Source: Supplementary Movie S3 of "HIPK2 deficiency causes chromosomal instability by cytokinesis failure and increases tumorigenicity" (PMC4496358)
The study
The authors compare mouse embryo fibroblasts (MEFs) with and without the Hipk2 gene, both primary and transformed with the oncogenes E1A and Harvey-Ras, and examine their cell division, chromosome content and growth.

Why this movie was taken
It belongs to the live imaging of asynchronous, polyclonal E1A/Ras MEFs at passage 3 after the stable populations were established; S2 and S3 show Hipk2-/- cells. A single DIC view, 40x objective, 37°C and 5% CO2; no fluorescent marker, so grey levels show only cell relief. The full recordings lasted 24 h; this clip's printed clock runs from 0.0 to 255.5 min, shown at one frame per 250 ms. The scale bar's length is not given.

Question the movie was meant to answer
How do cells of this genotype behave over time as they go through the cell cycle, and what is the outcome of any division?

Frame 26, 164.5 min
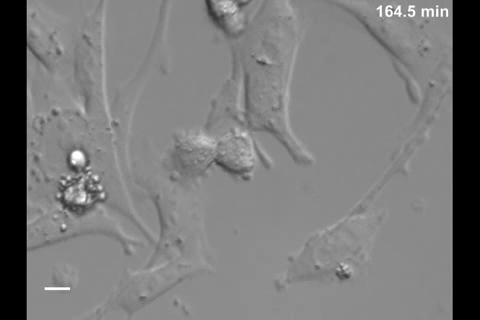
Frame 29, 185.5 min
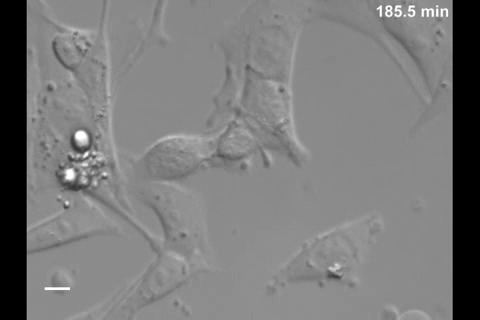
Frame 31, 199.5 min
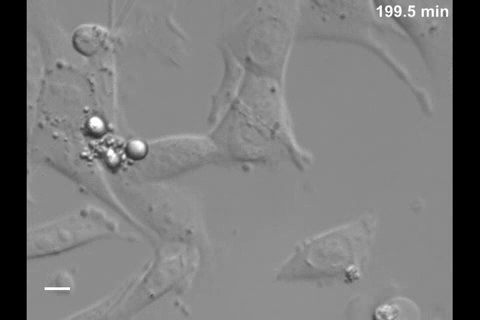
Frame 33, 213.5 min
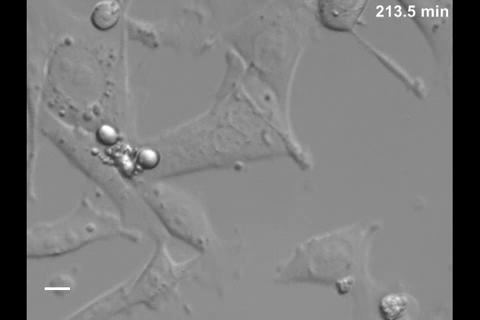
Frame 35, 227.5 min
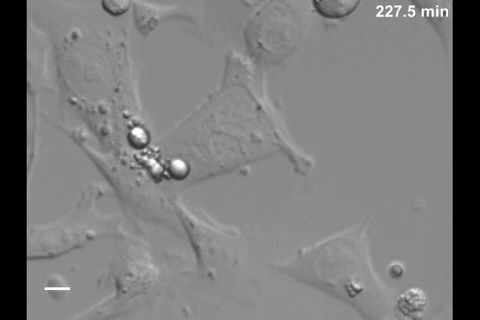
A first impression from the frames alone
The lobes spread into interphase form on a narrow arm, which then widens into continuous cytoplasm about 100 min after cleavage. Seen: a sharp cleft at 164.5 min becomes a narrow tapering arm at 185.5 min. Nucleus-like ovals appear by 192.5-199.5 min. The arm then broadens, and one sheet spans the junction by 213.5 min. Known: a furrow that fails because its ring or midzone is defective usually regresses soon after ingression, while a bridge that reopens after respreading points to a late, abscission-stage failure, the step linked to HIPK2 and midbody H2B. Inference: the furrows may have ingressed almost fully and been lost only at the bridge. Late reopening after nuclei re-form and traction resumes could mean that spreading forces pull an uncut bridge open.

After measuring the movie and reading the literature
A three-way cell division that undoes itself
In one filmed mouse cell lacking the Hipk2 gene, a split into three rounded lobes was followed, about 105-119 minutes later, by at least two of the lobes coming to look like one flat cell with several nuclei, but membrane continuity was not tested.

Three tests that would decide the matter, membrane continuity, nuclear number and midbody state, cannot be run on DIC. What follows is one division, 1 of 1 of its kind in three movies.

The cell rounds up, then between 91 and 98 min becomes three lobes. It is the cell of Fig 1H, so the genotype is Hipk2-/-. Figure stamps put cleavage near 94.5 min (inference).

The lobes never visibly part. The left-middle cleft is about 15 px wide at 164.5 min, 26 px at 178.5 and 19 px at 185.5. An oblique edge remains at 199.5 min, and by 213.5 min one outline spans both. Edge contrast at the junction falls from 24 to about 11 grey levels while a visible contact line in the same region stays at 20-39. Against full continuity, the residual lies above the null median of 7.3. The first reader's sequence is broadly right, but narrowing is not steady and no fine bridge is ever resolved, so 'lost only at the bridge' is not shown.

The third product was overlooked. Its compartment shrinks away, a large nucleus appears on the sheet's side, and a granule in it crosses the contact line, from +35 px to -11 px. But the nucleus itself could not be tracked and the line also moves. Three nuclei are about an even bet.

The comparison movies limit the claim. The one wild-type division separates within about an hour. The one other null division loses its cleft early and later does separate. Lasting re-merger is therefore seen once, in a multipolar division, and nothing here assigns it to Hipk2 loss. Absent HIPK2 at the midbody, three-pole geometry and extra chromosomes remain unseparated. Pulling-open by traction has only its timing.

The paper prints the final sheet but uses this movie for binucleated cells that 'enter an unhindered mitosis and produce vital progeny' (n=8). It scores only one or two nuclei per cell, and its supplementary live assays, S3 and S5, give failure rates and completion times, not regression times. Movie and text sit uneasily together, for one cell.

The kind of event is known. Incomplete multipolar mitoses yield binucleated cells and regressing bridges last 165 min on average in HBEC cells; tripolar mitosis with failed cytokinesis is on film; MEFs fail cytokinesis spontaneously. What is left is a single new case and a caution about reading Fig 1H. Membrane and H2B reporters with dye photoactivation, over many multipolar divisions of both genotypes, would settle it.

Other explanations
1. Sealed daughters overlapping or abutting (about 20-25%). For: these cells overlap neighbours; the junction keeps contrast 10.6-12.2 against a null median of 7.3. Against: a real contact line in the same frames gives 20-39.
2. Separation, then true cell fusion (about 5%). For: DIC cannot show the bridge was open. Against: lobes never visibly part.
3. Early furrow regression from a ring or midzone defect rather than abscission failure (about 40% as the stage, if failure is right). For: no fine bridge seen, junction broad again by 178.5 min. Against: discrete lobes last over 70 min and opening follows flattening.
4. One product already multinucleate and another anucleate (about 10%, overlapping with the others). For: the left nucleus is faint. Against: it tracks to f35.

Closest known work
NEAREST, PMC5355243 (opened): live imaging names 'incomplete multipolar mitoses' as an origin of binucleated cells; bridges that regress last 164.8 ± 111.1 min (HBEC) and 353.6 ± 376.2 min (MeT5A), so 105-119 min is ordinary. Differs: asbestos, human cells.
PMC13325660 (opened): about 75% of the TP-NC class of tripolar cells polyploid, attributed to failed cytokinesis during or after tripolar mitosis, with live imaging. Differs: human cells, no HIPK2.
LEFT AS NEW: only this case in a Hipk2-/- MEF, the possible return of all three products, and the caution about Fig 1H.
Also opened: PMC6721694 (bridges retracting daughters, cited there), PMC6021368 (HIPK2/H2B at midbody), PMC5412395 (v-Src furrow regression), PMC13147676 (spontaneous failure in MEFs, so not specific to Hipk2 loss), PMC2289843 (nothing on re-merging in passages read). Abstracts only: PMC6678495, PMC5823655 (force drives abscission, opposite to the tension idea).

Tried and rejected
Local-variance outline for width: merged the junction with the cell above. Ridge width: usable to f29, unreliable at f30 and in some columns later. Tracking the third nucleus: failed. Counting nuclei before mitosis at f1-3: texture too confused, so the binucleated start stated in the text is unverified. Null strips in a check partly cross a nuclear edge, hence the wide range. Doubt that the clip is S3: removed by Fig 1H.

